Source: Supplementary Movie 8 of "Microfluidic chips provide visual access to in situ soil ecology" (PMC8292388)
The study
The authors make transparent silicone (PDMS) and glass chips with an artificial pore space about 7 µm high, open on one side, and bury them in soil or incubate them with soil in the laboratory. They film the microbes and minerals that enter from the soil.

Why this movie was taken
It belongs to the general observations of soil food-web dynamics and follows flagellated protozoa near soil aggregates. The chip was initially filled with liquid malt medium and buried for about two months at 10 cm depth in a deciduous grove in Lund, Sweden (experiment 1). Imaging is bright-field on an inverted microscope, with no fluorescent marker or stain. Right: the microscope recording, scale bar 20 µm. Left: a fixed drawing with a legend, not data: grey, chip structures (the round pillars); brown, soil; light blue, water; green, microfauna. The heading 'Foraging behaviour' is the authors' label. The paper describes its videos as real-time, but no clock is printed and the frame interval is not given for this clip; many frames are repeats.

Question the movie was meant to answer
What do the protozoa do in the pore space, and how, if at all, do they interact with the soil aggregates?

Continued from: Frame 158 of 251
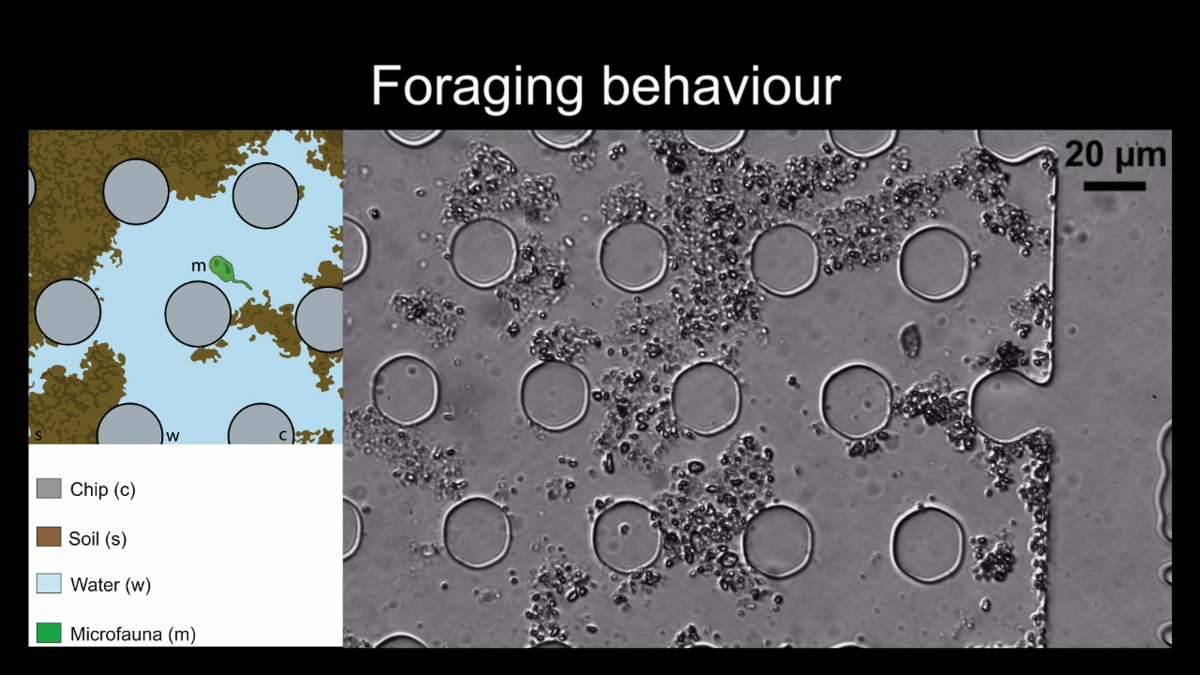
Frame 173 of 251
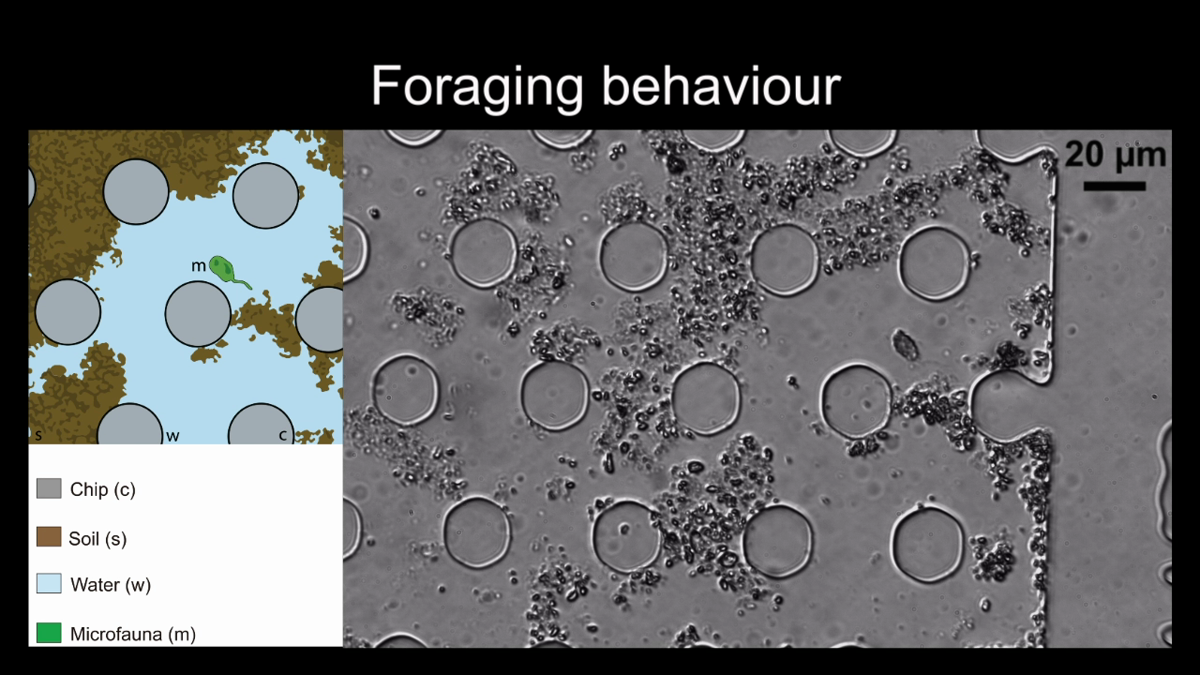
The protist stops its slide and swings round to face back along the way it came. Its centre moves about 2 µm, all early on, and has begun to reverse by the end, while the long axis rotates by about 30°. The downstream drift has been arrested although specks in the gap beside the pillar keep flowing, so the cell is again working against the current or holding on to something.

The flagellum becomes traceable again as a long, thin, slightly wavy filament, about 12 µm long. It reaches from the front end over the open water beside the bridging aggregate and passes within about 2 µm of the loose outermost grains. The body's swing follows the flagellum's new direction, as in the earlier turns, which supports flagellar steering.

This is the first time in the clip that the flagellum lies along the flank of an aggregate, so it could sample the water or surfaces there. The outer grains keep their positions and no uptake is visible.

Between the next pillars, much smaller specks cross open water in single file along one lane. All go the same way, as expected of particles carried by the flow.

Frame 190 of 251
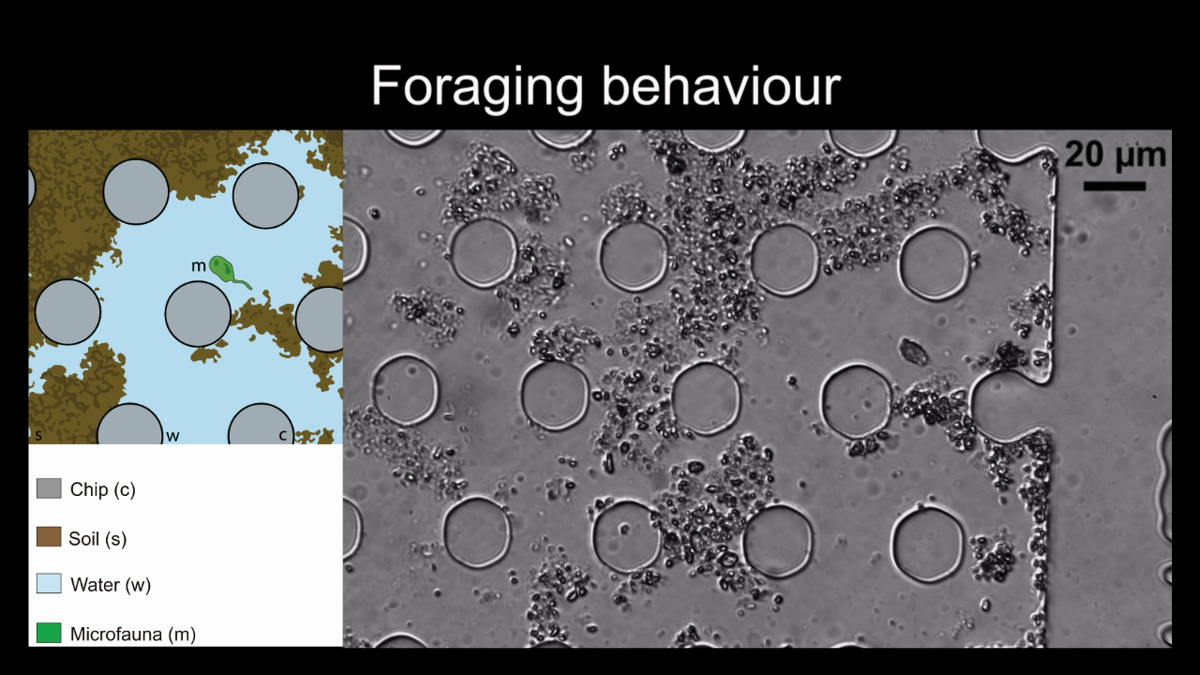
The protist starts travelling again, now upstream, and lays its flagellum along the edge of the bridging aggregate. Its centre moves about 3.5 µm at a fairly even pace, toward the grains and toward the chip wall, while the long axis turns by only about 10–15°. Specks beyond the pillar still drift the opposite way, so this leg cannot be passive transport; the cell is pulling itself against the current.

The flagellum leads as a long wavy filament and comes down onto the outermost grains as the cell closes in. The loose outer grains, which had kept their places through all earlier frames, begin to shift by a few tenths of a micrometre, while the packed core of the same aggregate does not move. The timing and place point to the flagellum, by touch or by the current of its beat, although flow diverted around the approaching body could add to it.

This is the clearest sign so far that the cell acts on an aggregate, and it involves the front end. In free-living kinetoplastids, for comparison, the anterior flagellum carries food particles to the mouth (PMC8061765), so sampling attached bacteria is plausible. No particle is seen travelling to the cell, so feeding remains a guess.

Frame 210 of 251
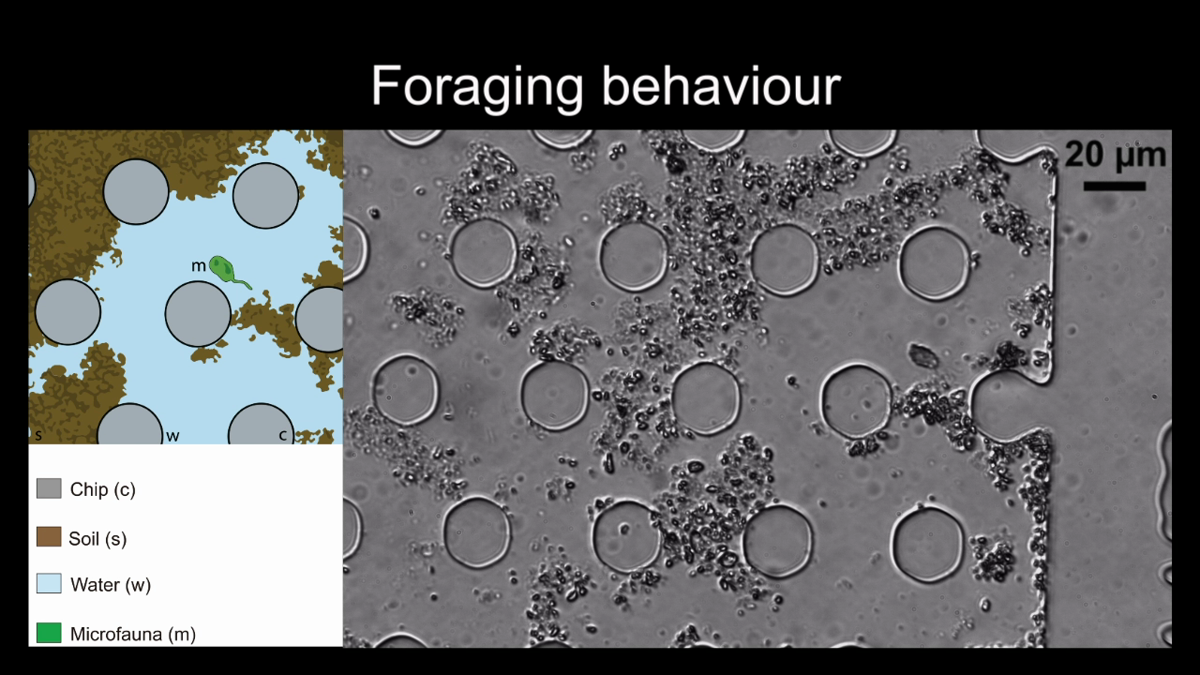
The protist works its way along the flank of the bridging aggregate with its flagellum among the loose outer grains, and those grains are visibly displaced. The centre advances about 3 µm toward the neighbouring chip wall, against the current and mostly in the second half of the interval, while the long axis turns by only about 10°.

The flagellum is faint but traceable as a wavy line from the front end, curving over the outermost grains and beyond. Beneath it one small grain shifts by about 1 µm and changes its focus, a rod-shaped one moves by about half as much and rotates, and a larger neighbour is nudged too. The packed core of the aggregate does not move at all. A movement confined to the loose grains within the flagellum's reach fits direct contact or the local current of the beat; drag from water squeezed between cell and grains is a weaker alternative.

The body's front end is now only about 2 µm from the nearest loose grain, and a short dark strand, probably the flagellum's base, spans much of that gap. Skirting the aggregate while sweeping it with the flagellum fits probing for surface prey. No particle is seen captured or taken into the cell, so foraging is more plausible than before but not demonstrated.

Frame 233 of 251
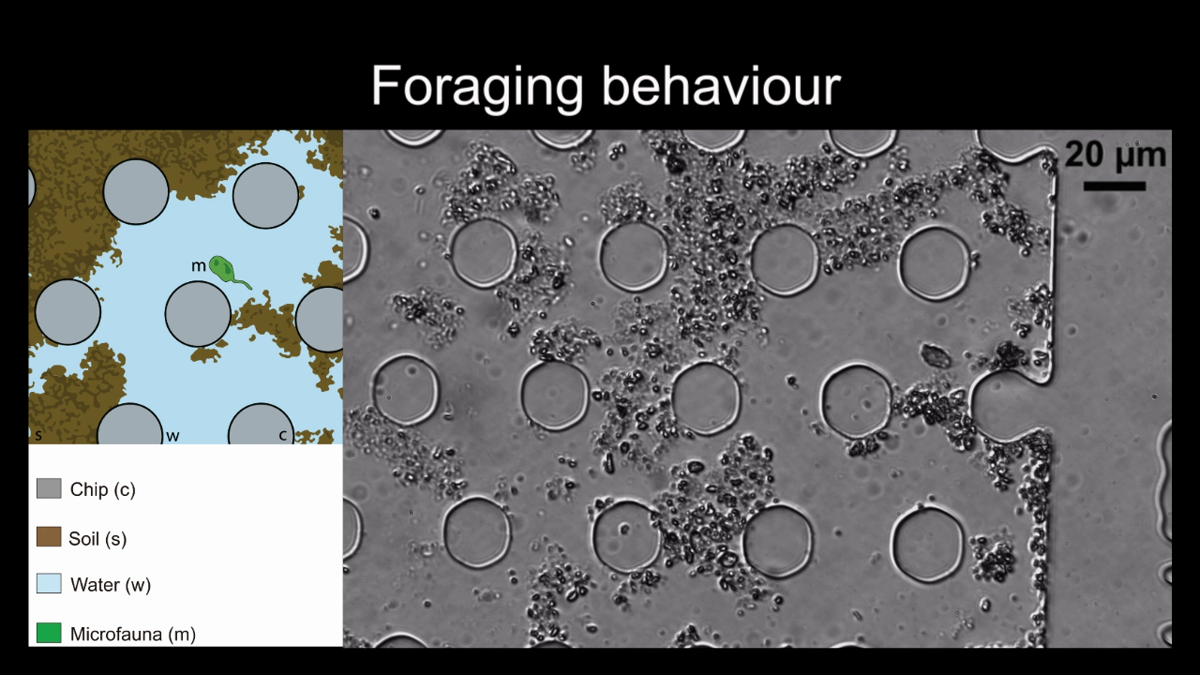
The protist keeps pulling itself upstream along the flank of the bridging aggregate. It advances about 4 µm toward the small clump at the chip wall, mostly in the later part of the interval, with its long axis at nearly the same heading. That axis lies some 30° off the direction of travel, so the cell moves obliquely here too, now against the current. Drift therefore cannot explain every oblique slide; towing from one end at an angle, or gliding on the floor or ceiling, remains a good explanation for this one.

The flagellum is traceable at first as a faint arc from the front end, curving over the loose grains. By the end only a short dark stub projects from the front, so it has probably swung out of focus or folded close to the body.

The loose grains of the bridging aggregate stay in their new, displaced positions and have not sprung back, while its packed core is still unmoved. The body lies only about 2 µm from them and is closing on the loose edge grain of the wall clump, which begins to shift toward open water near the end. The cell outline stays intact and no uptake is seen, so the grains are handled or stirred, but feeding remains undemonstrated.

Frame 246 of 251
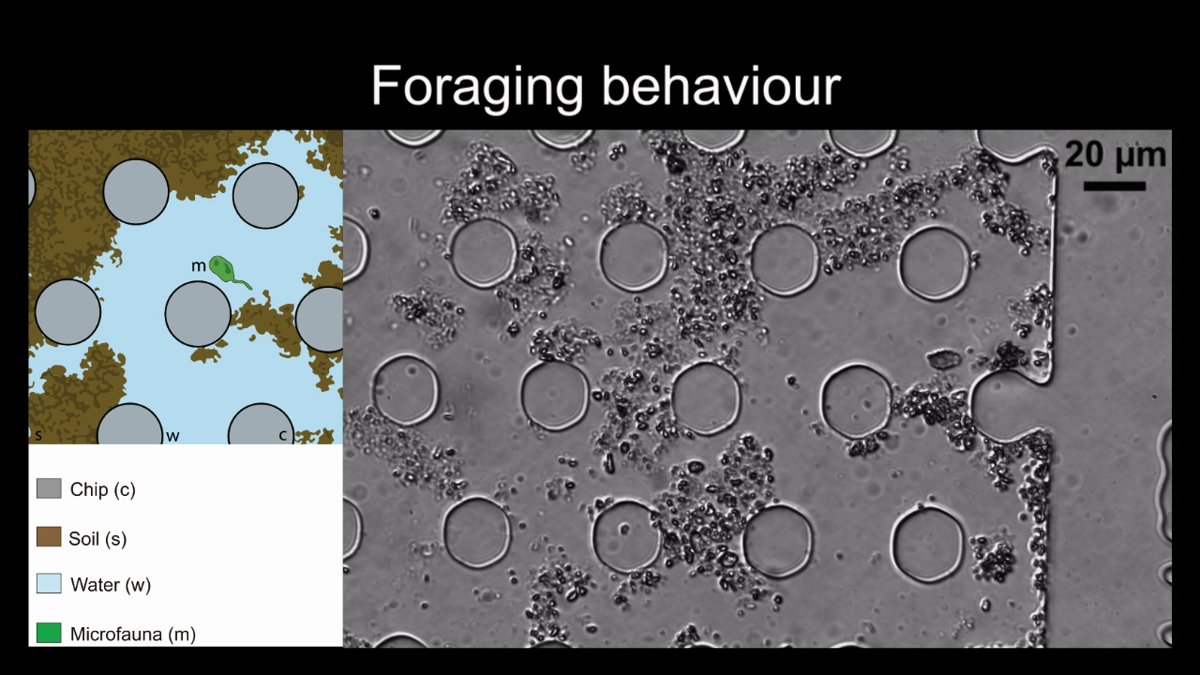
The protist turns toward the small wall clump and disturbs its loose edge grain. Its long axis swings by about 35°, from slanting toward the bridging aggregate to pointing at the clump, while its centre advances about 3 µm, still against the current. Turning and advance occur together, so this is steering on the move more than a pivot in place.

The flagellum is out of view for most of the interval, then reappears at the end as a fine bright line beyond the edge grain, directed past the clump into the open water along the chip wall. The body again follows the direction of the flagellum, as in the earlier turns.

The round edge grain moves about 2 µm away from the chip wall as the cell's front end arrives, and only 1–2 µm of water now separates them. Its darker neighbours in the clump stay put, so the push is local, probably by the flagellum or its current. Behind the cell, the loose grains of the bridging aggregate settle partly back, one of them completely, now that the flagellum no longer lies over them. That reversal supports the cell as the cause of their displacement. No particle is seen entering the cell, so sampling is likely but feeding is still an inference.

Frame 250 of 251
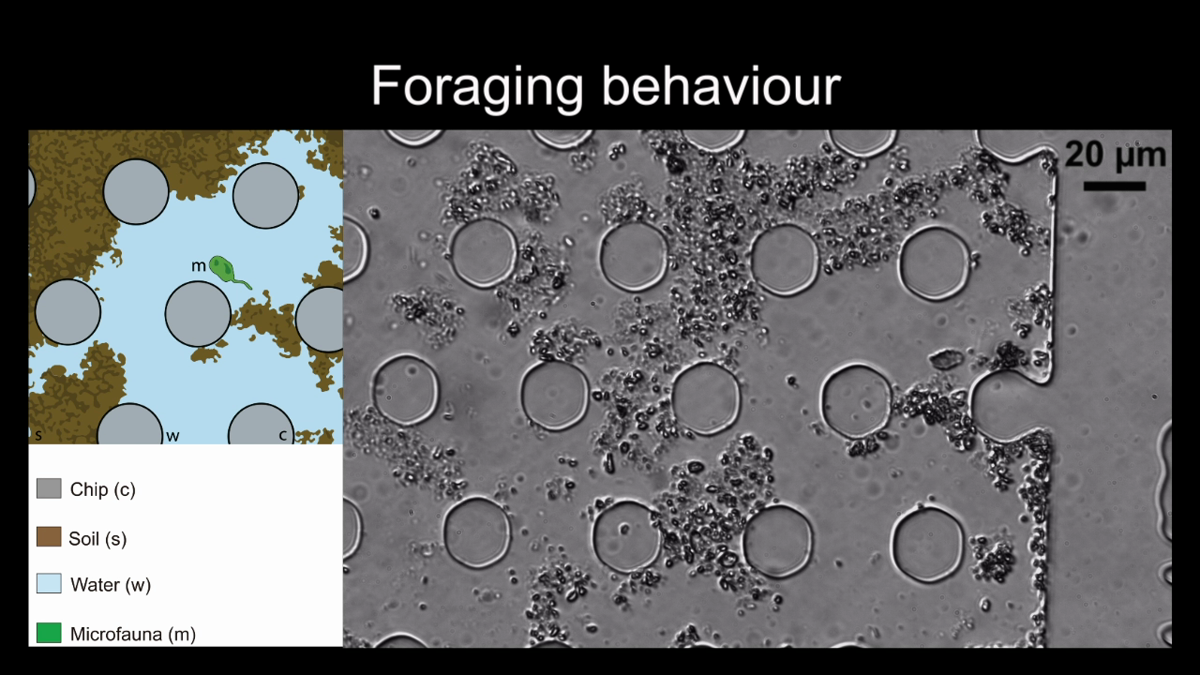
The protist continues the same turn as the clip ends, with its front end beside the loose edge grain of the wall clump. Its long axis swings by another 10° or less, the leading end moving farther from the bridging aggregate, while its centre advances by under 1 µm. The flagellum remains visible as a fine line beyond the edge grain, directed away from the bridging aggregate, and it swings slightly toward the chip wall, so it is probably steering this slow reorienting phase.

Only about 1–2 µm of water separates the body from the edge grain, which stays in its displaced position. No uptake is visible.

Over the clip, the cell backs against one aggregate, leaves it with the current, stops and turns in open water, then pulls itself back upstream along a second aggregate and ends at the first one again. Loose grains shift where its flagellum or front end comes close and partly return afterwards, while the packed cores do not move. That resembles searching and probing of surfaces, as in flagellates that feed on attached bacteria, but undirected wandering in a crowded pore could bring it past the same grains. The movie therefore shows movement among aggregates and slight, local disturbance of them, not demonstrated feeding.

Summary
One flagellated protist, about 11–12 µm long, works its way through a water-filled pore about 7 µm high among soil aggregates. There is no clock, so times are frame numbers. The water is not still: suspended specks drift along shared lanes around the pillars throughout the clip, mostly at 0.1–0.7 µm per frame. The cell pivots beside a small clump at the chip wall and brings its rear end within a micrometre of it (1–46). It then leaves behind an outstretched flagellum, in the direction of the current (46–95). It holds its place and turns in open water (95–126) and points its flagellum at the bridging aggregate (147). After a short downstream slide (147–167) it turns round and pulls itself upstream along that aggregate's flank (173–233), with its flagellum over the loose outer grains. It ends facing the wall clump where it began (246–250).

The cell therefore went out about 23 µm and curved back to about 12 µm from its start. Holding station and travelling upstream need thrust or grip; the outward leg could be partly drift. Fewer than half of the frames are distinct images, so brief pauses may be repeats.

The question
The movie answers this partly. The protist turns, makes short legs through open water and visits aggregates. It does interact with them, gently. While its flagellum lies over the edge of the bridging aggregate (about 182–233), loose grains that had not moved before shift by about 0.5–1 µm and partly return when it moves on (246), while the packed core stays fixed. A loose grain at the wall clump moves about 2 µm when the cell is alongside, on both visits (1–46, 233–246), and goes back in between. Contact and the current of the flagellum cannot be told apart. No particle is seen captured or taken up. "Foraging" is therefore plausible, as probing of surfaces, but feeding is not demonstrated, and one cell followed briefly cannot show preference for aggregates.

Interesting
1. Only the loose outer grains move, and only when the cell is near. I am fairly sure of the displacement and its timing, less sure that touch causes it. High-speed imaging with tracer beads would separate touch from flow, and fluorescent bacteria on the grains would show whether prey is dislodged and eaten.

2. The cell leaves with the current, at about the speed of drifting specks, and returns against it. Upstream swimming or gliding could keep a protist near a food patch in moving pore water. I am confident of the flow, moderately confident of active upstream travel, and unsure whether flow guides the heading. Filming cells with the flow stopped or reversed would test this. The smaller bodies crossing the pores (126, 147, 173) follow the same lanes, so they are probably carried particles, not swimming prey.

3. The heading turns in the same sense through most of the clip, by roughly 230° from frame 65 to 250, and the body follows the direction in which the flagellum bends (95–147, 173, 246). A turning bias could return the cell to the clump without any cue. I am fairly sure of the rotation, not of its cause. Tracking many cells in empty and aggregate-filled chips would test it.

